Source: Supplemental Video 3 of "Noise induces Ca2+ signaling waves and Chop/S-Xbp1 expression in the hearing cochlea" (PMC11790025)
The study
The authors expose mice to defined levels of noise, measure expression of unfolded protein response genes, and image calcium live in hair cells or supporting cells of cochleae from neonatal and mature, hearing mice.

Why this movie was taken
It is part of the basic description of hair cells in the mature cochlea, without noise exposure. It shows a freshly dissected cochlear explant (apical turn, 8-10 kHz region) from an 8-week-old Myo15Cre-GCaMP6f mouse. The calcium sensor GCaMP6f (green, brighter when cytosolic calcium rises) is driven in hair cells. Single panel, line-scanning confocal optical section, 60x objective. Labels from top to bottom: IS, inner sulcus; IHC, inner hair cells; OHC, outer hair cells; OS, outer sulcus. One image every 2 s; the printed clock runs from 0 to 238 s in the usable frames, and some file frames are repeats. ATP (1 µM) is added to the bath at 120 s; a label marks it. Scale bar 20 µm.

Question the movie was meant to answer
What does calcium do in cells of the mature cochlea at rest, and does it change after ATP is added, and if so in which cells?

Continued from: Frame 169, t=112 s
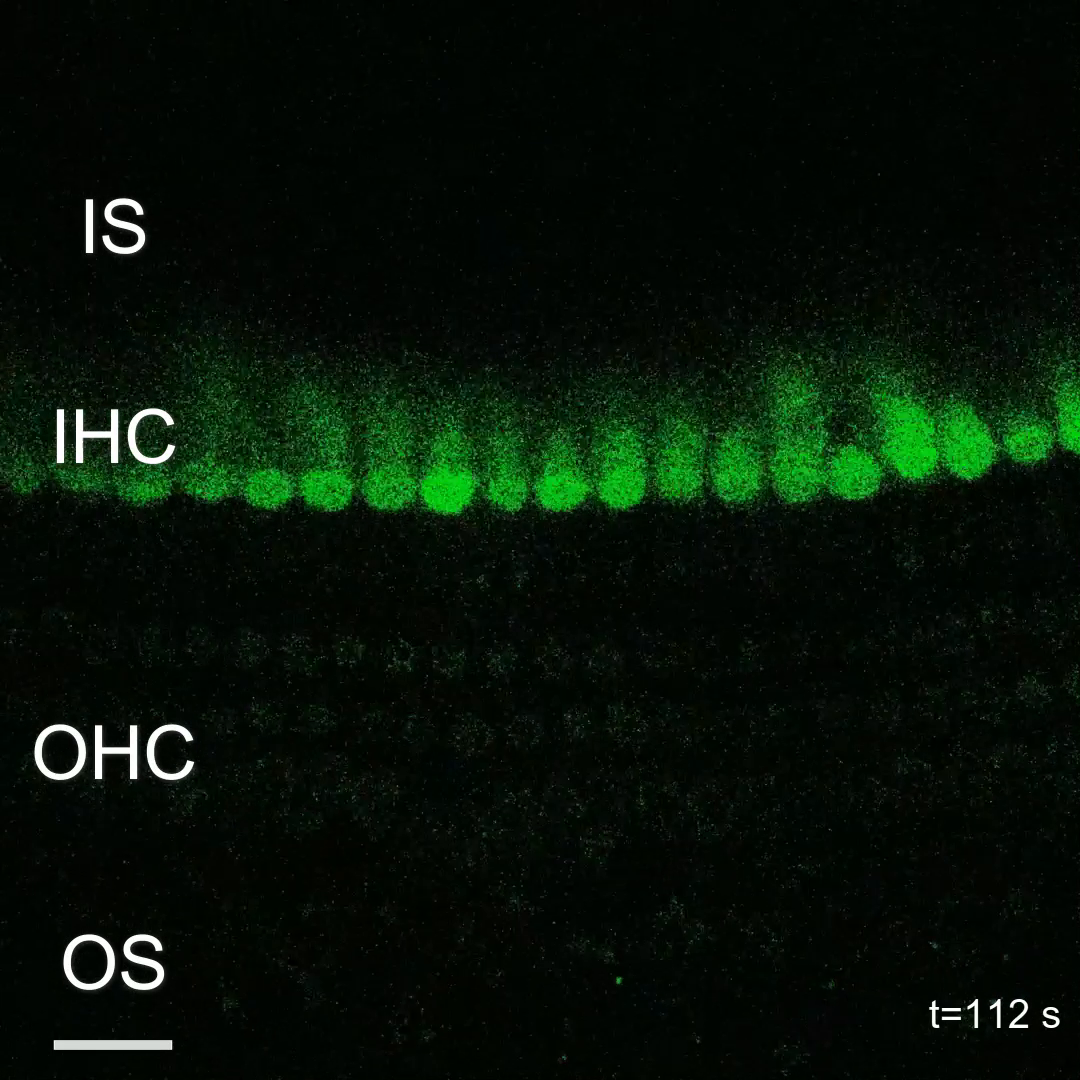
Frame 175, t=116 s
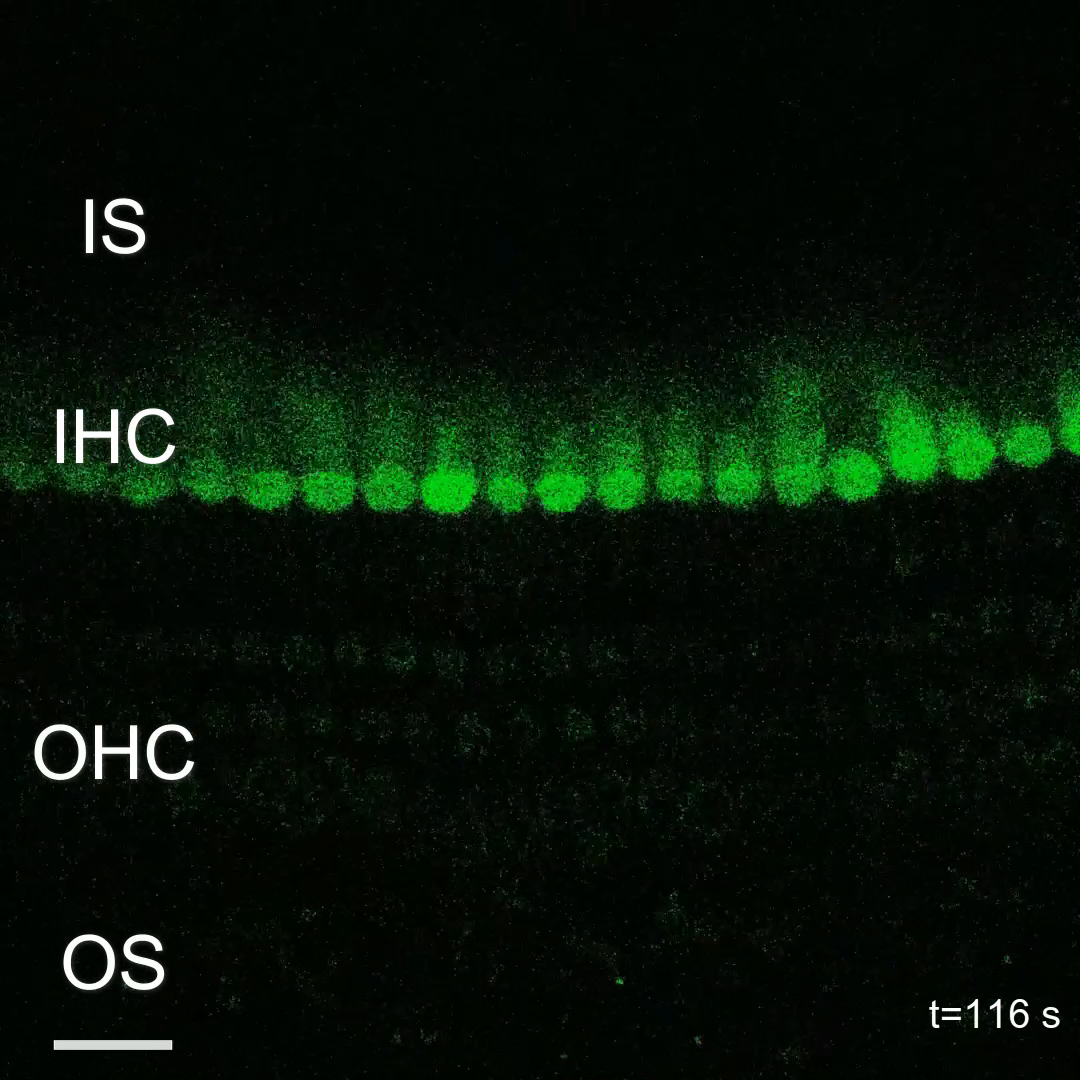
The inner hair cells show no new calcium transient in these last seconds before ATP. The rounded cell and its larger neighbour do not return to their level at 110 s, nothing spreads along the row, and the formerly dim cell holds its raised signal.

What changes is the level of the cells being sampled. Upper bodies fade in many cells while the rounded ends facing the outer hair cells persist as compact profiles, and near one end of the row a cell fills into a round profile. GCaMP6f is largely excluded from the nucleus, and the dark nuclei seen earlier in the row are gone, so the section has probably slid past the nuclei toward one end of the cells. The movie does not show whether that is the synaptic or the hair-bundle end.

The tissue has now moved further than it had at 110 s, and the three cells have not brightened. That supports reading the 110 s event as a calcium transient: a changed section alone does not produce it. The outer hair cells stay at noise level, and any ATP response must be judged against this shifted baseline.

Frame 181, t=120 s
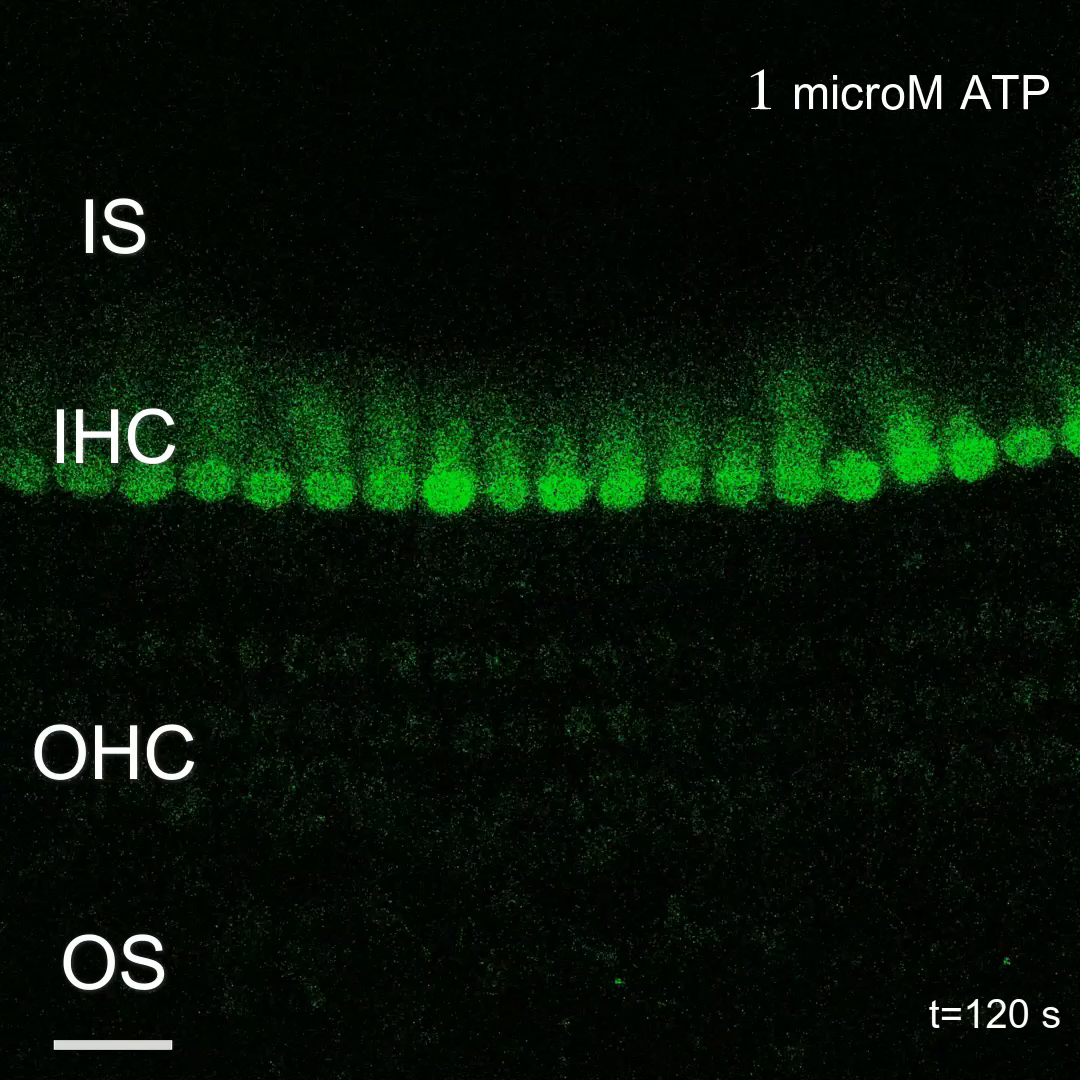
The inner hair cells show no clear calcium response in the first frame after ATP, but GCaMP6f brightens in small patches on their inner sulcus side. One patch beside the row begins to rise at 118 s and about doubles by 120 s, and two others at the margins of the field appear at 120 s, while the inner sulcus between them stays dark. They look blurred, so they are probably sensor-bearing cells lying just outside the section; whether they are hair cells is unclear. This may be the first response to ATP, starting a frame before the label, although movement could contribute.

The row itself is still moving, as it was before the label, so the addition alone did not start the slip. At 120 s the four or so cells at one end change from dim profiles to full round ones, while the larger neighbour of the rounded cell loses some signal, which fits a tilt or lift better than calcium entry. A faint haze rises over the whole field, outer hair cells included, so it is not a hair-cell response.

P2X channels open within milliseconds of binding ATP and P2Y-driven store release usually takes seconds, but ATP must first diffuse through bath and tissue. One early frame cannot count as a negative result for the hair cells.

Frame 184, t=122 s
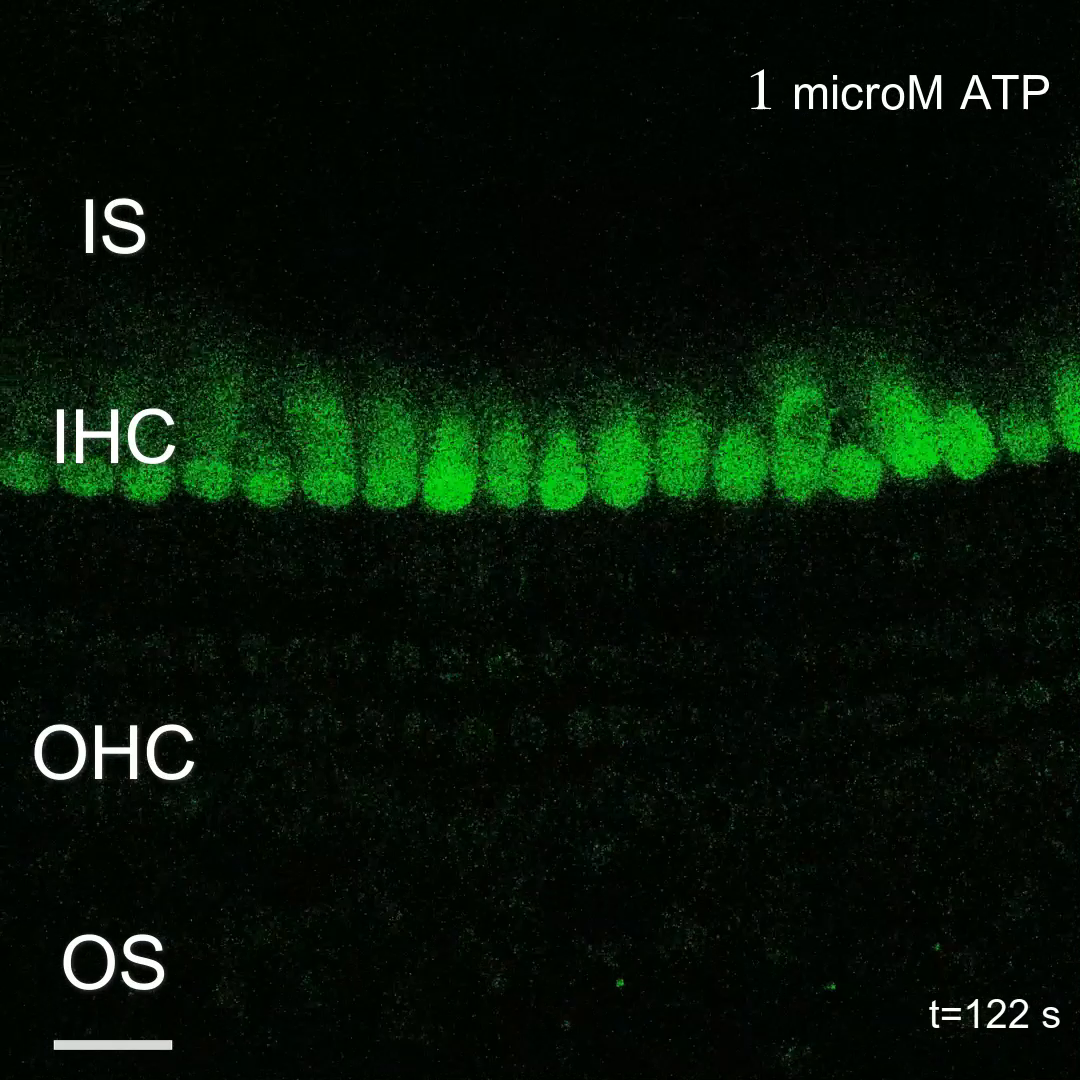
The inner hair cells still show no separable response to ATP 2 s after its addition; the tissue is sliding back so that the section again cuts through their full bodies. Rounded profiles in the middle of the row become elongated, sharply bounded bodies, and the cell beside the rounded cell shows an arc of cytoplasm around a dark centre, probably its nucleus, which a calcium rise alone would not create. The haze clears. The rounded cell's larger neighbour and the next cell regain area, while the cell beyond them fades, a mixture that fits refocusing. The outer hair cells keep faint outlines without a clear rise.

The return passes through about the same level as at 110 s, and this time the rounded cell and its neighbours stay at their ordinary brightness. This is close to a repeat of the same view without the event, and it supports a true calcium transient at 110 s.

On the inner sulcus side, the patches beside the row and at the field margins stay bright, and another begins to appear. These scattered cells, rather than the hair cell rows, are the best candidates for an ATP response so far.

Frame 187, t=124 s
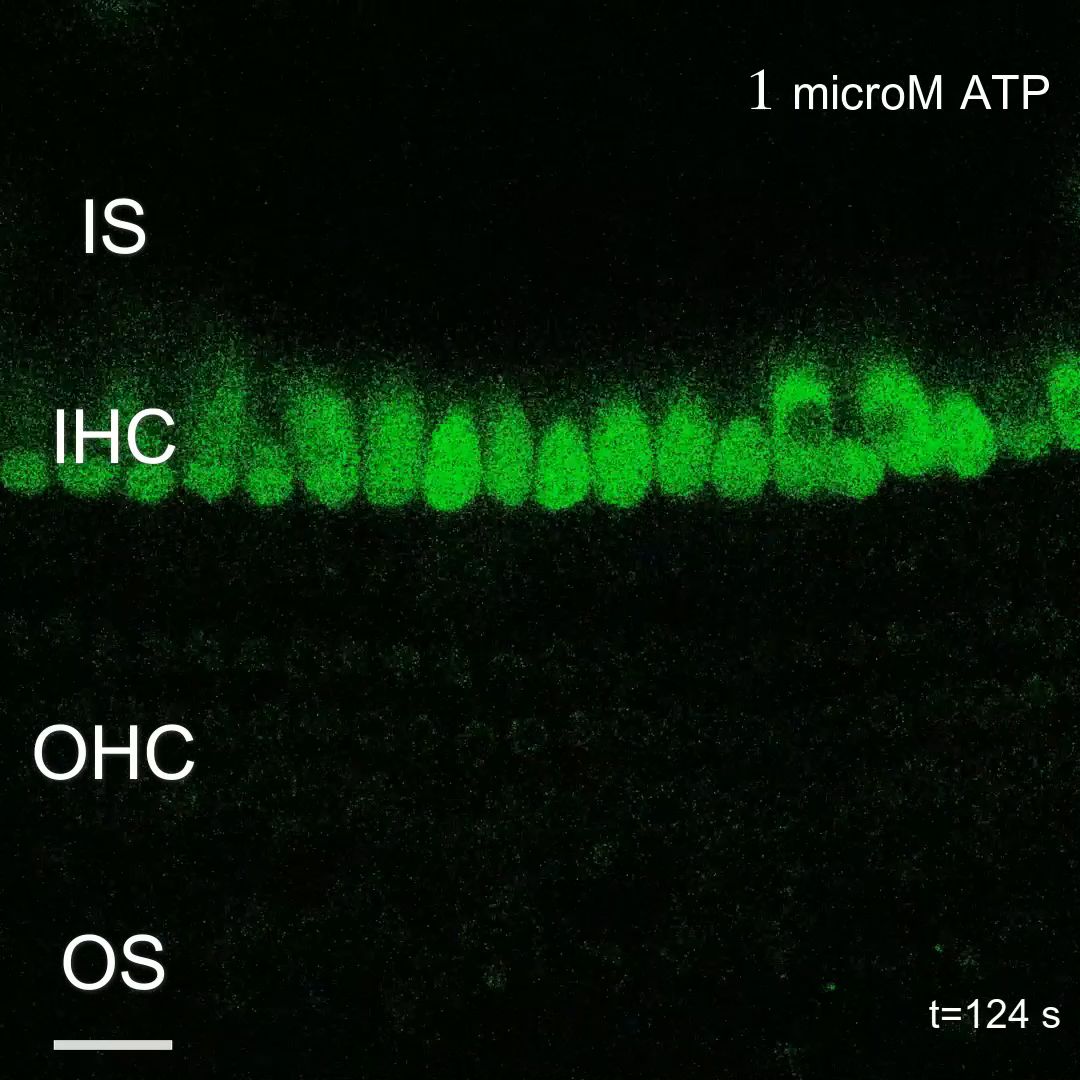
The inner hair cells regain full, evenly filled bodies 4 s after ATP because the section has returned to about the level it had at the start, not because their calcium has clearly risen. No cell in the row is much brighter than it was in the first seconds, except the formerly dim one, which had already changed before ATP. The outlines agree: the cell beside the rounded cell now shows a well-defined dark nucleus under bright cytoplasm, its larger neighbour gains a dark recess that is probably its own nucleus, and the rounded cell shrinks between them. Calcium entry alone would not rearrange these borders. A small rise in some cells could still be hidden by the movement. The outer hair cells' rings weaken slightly, so they show no response either.

In contrast, the scattered patches on the inner sulcus side are now clearly brighter than at any time before ATP. One of them nearly doubles within this 2 s step. Because the hair cell row looks much as it did at 0 s, when these patches were absent, refocusing is a poor explanation and a calcium rise in GCaMP6f-expressing cells outside the hair cell rows is likely. P2X entry or P2Y store release could both act this fast.

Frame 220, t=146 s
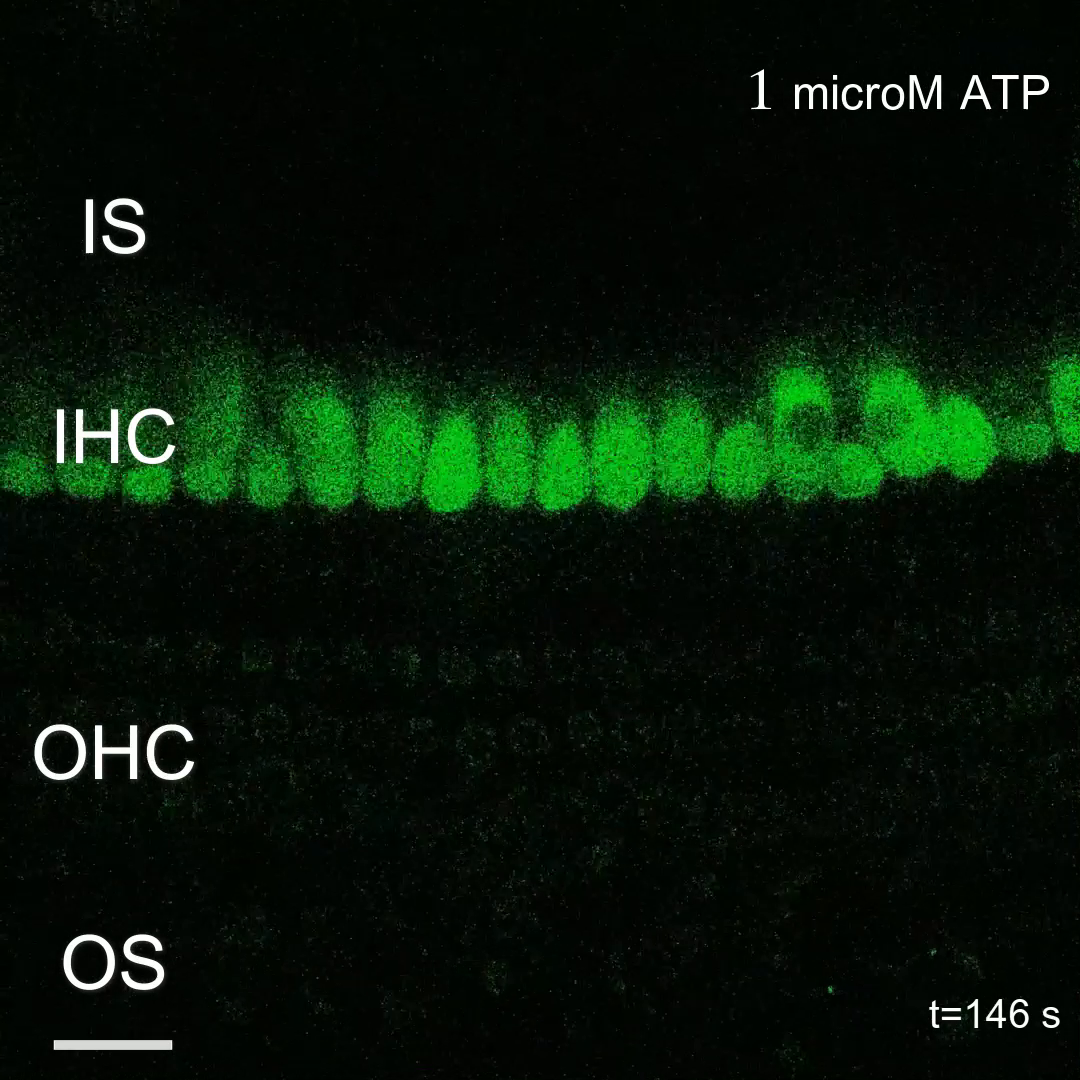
The inner hair cells show no calcium response between 4 and 26 s after ATP, although ATP has probably reached the tissue. Their bodies keep the signal they had at 124 s, with no further climb, oscillation or spread along the row, and the nuclear outlines hold, so the tissue is nearly still. The outer hair cells keep faint rings without a clear rise.

The patches on the inner sulcus side give the contrast. The brightest at the field margin peaks near 130 s at more than three times its level before ATP and has lost most of the rise by 146 s; two others also fall, while a weaker one holds longer. A rise and fall over about 20 s in a still section is calcium, not focus. Which cells these are is uncertain: probably cells outside the hair cell rows that also carry the sensor.

1 µM is low for many P2X2 channels, and P2Y receptors can be more sensitive. Yet dose alone does not settle the matter: in the same laboratory's neonatal preparation with the same sensor, 1 µM ATP lights up nearly all inner and outer hair cells within seconds. Adult hair cells are therefore probably less responsive, through fewer receptors or stronger calcium clearance and buffering. Small rises in near-saturated cells could still be missed.

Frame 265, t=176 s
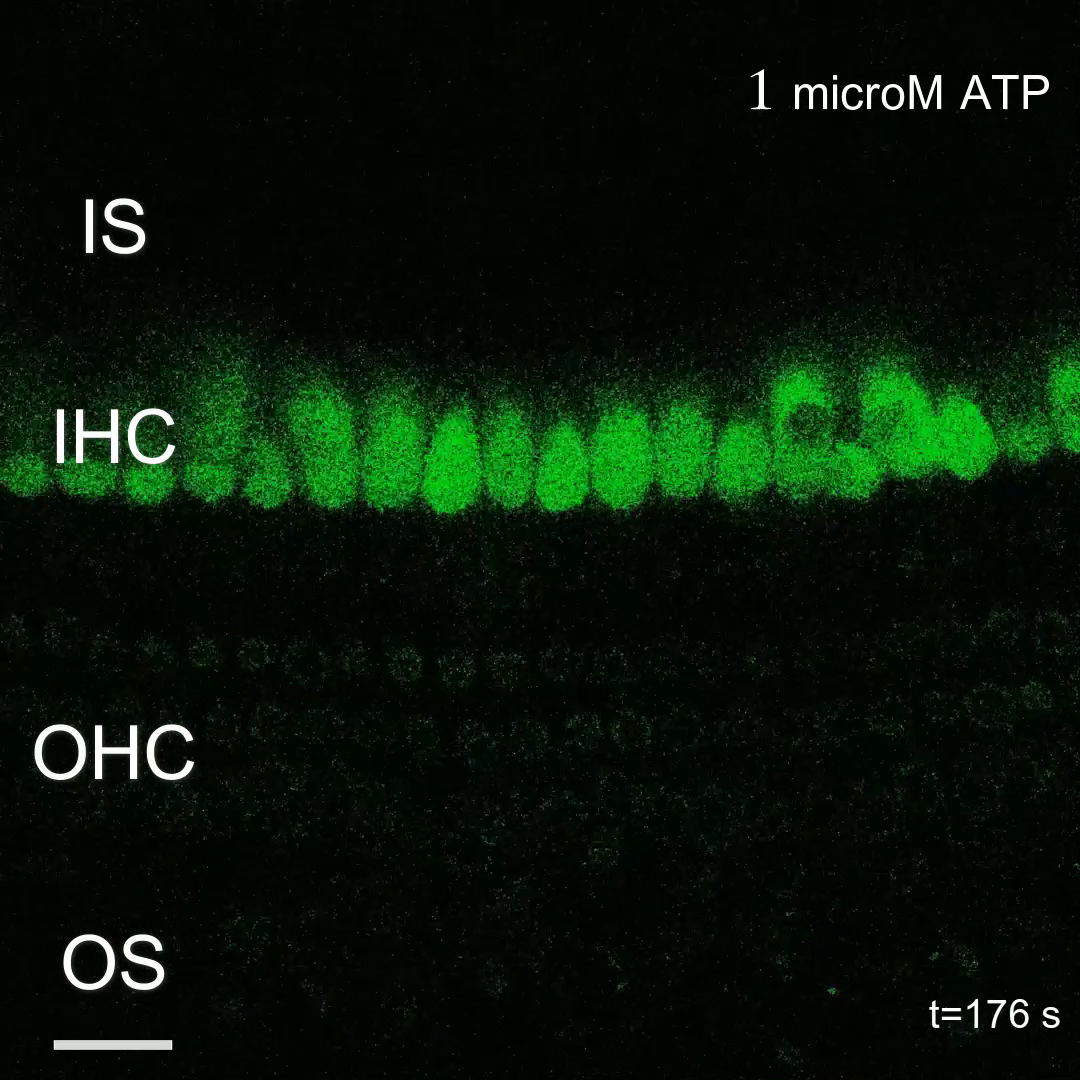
The inner hair cells hold their calcium steady from 26 to 56 s after ATP: no cell shows a clear rise, and none oscillates or passes a wave along the row. The middle cells keep the same bright, full bodies, fading only slightly. The formerly dim cell stays well above its early level. The rounded cell's border blends further into its neighbour while that neighbour's nucleus stays dark, so only a slight drift of the section is needed.

The outer hair cells' rings, probably thin cytoplasm around nuclei, look a little clearer at 176 s, but they vary about as much between earlier frames, so this is not a response.

The patches on the inner sulcus side return most of the way to their level before ATP, completing a transient of roughly half a minute. Slow diffusion or rapid ATP breakdown is therefore a weak explanation for the quiet hair cells, because ATP very probably acted on other cells in the same field within seconds. Low receptor expression or strong calcium clearance in adult hair cells is more plausible. A brief early P2X entry hidden by the movement remains possible, and nothing in this recording shows that these hair cells could have responded to a higher dose.

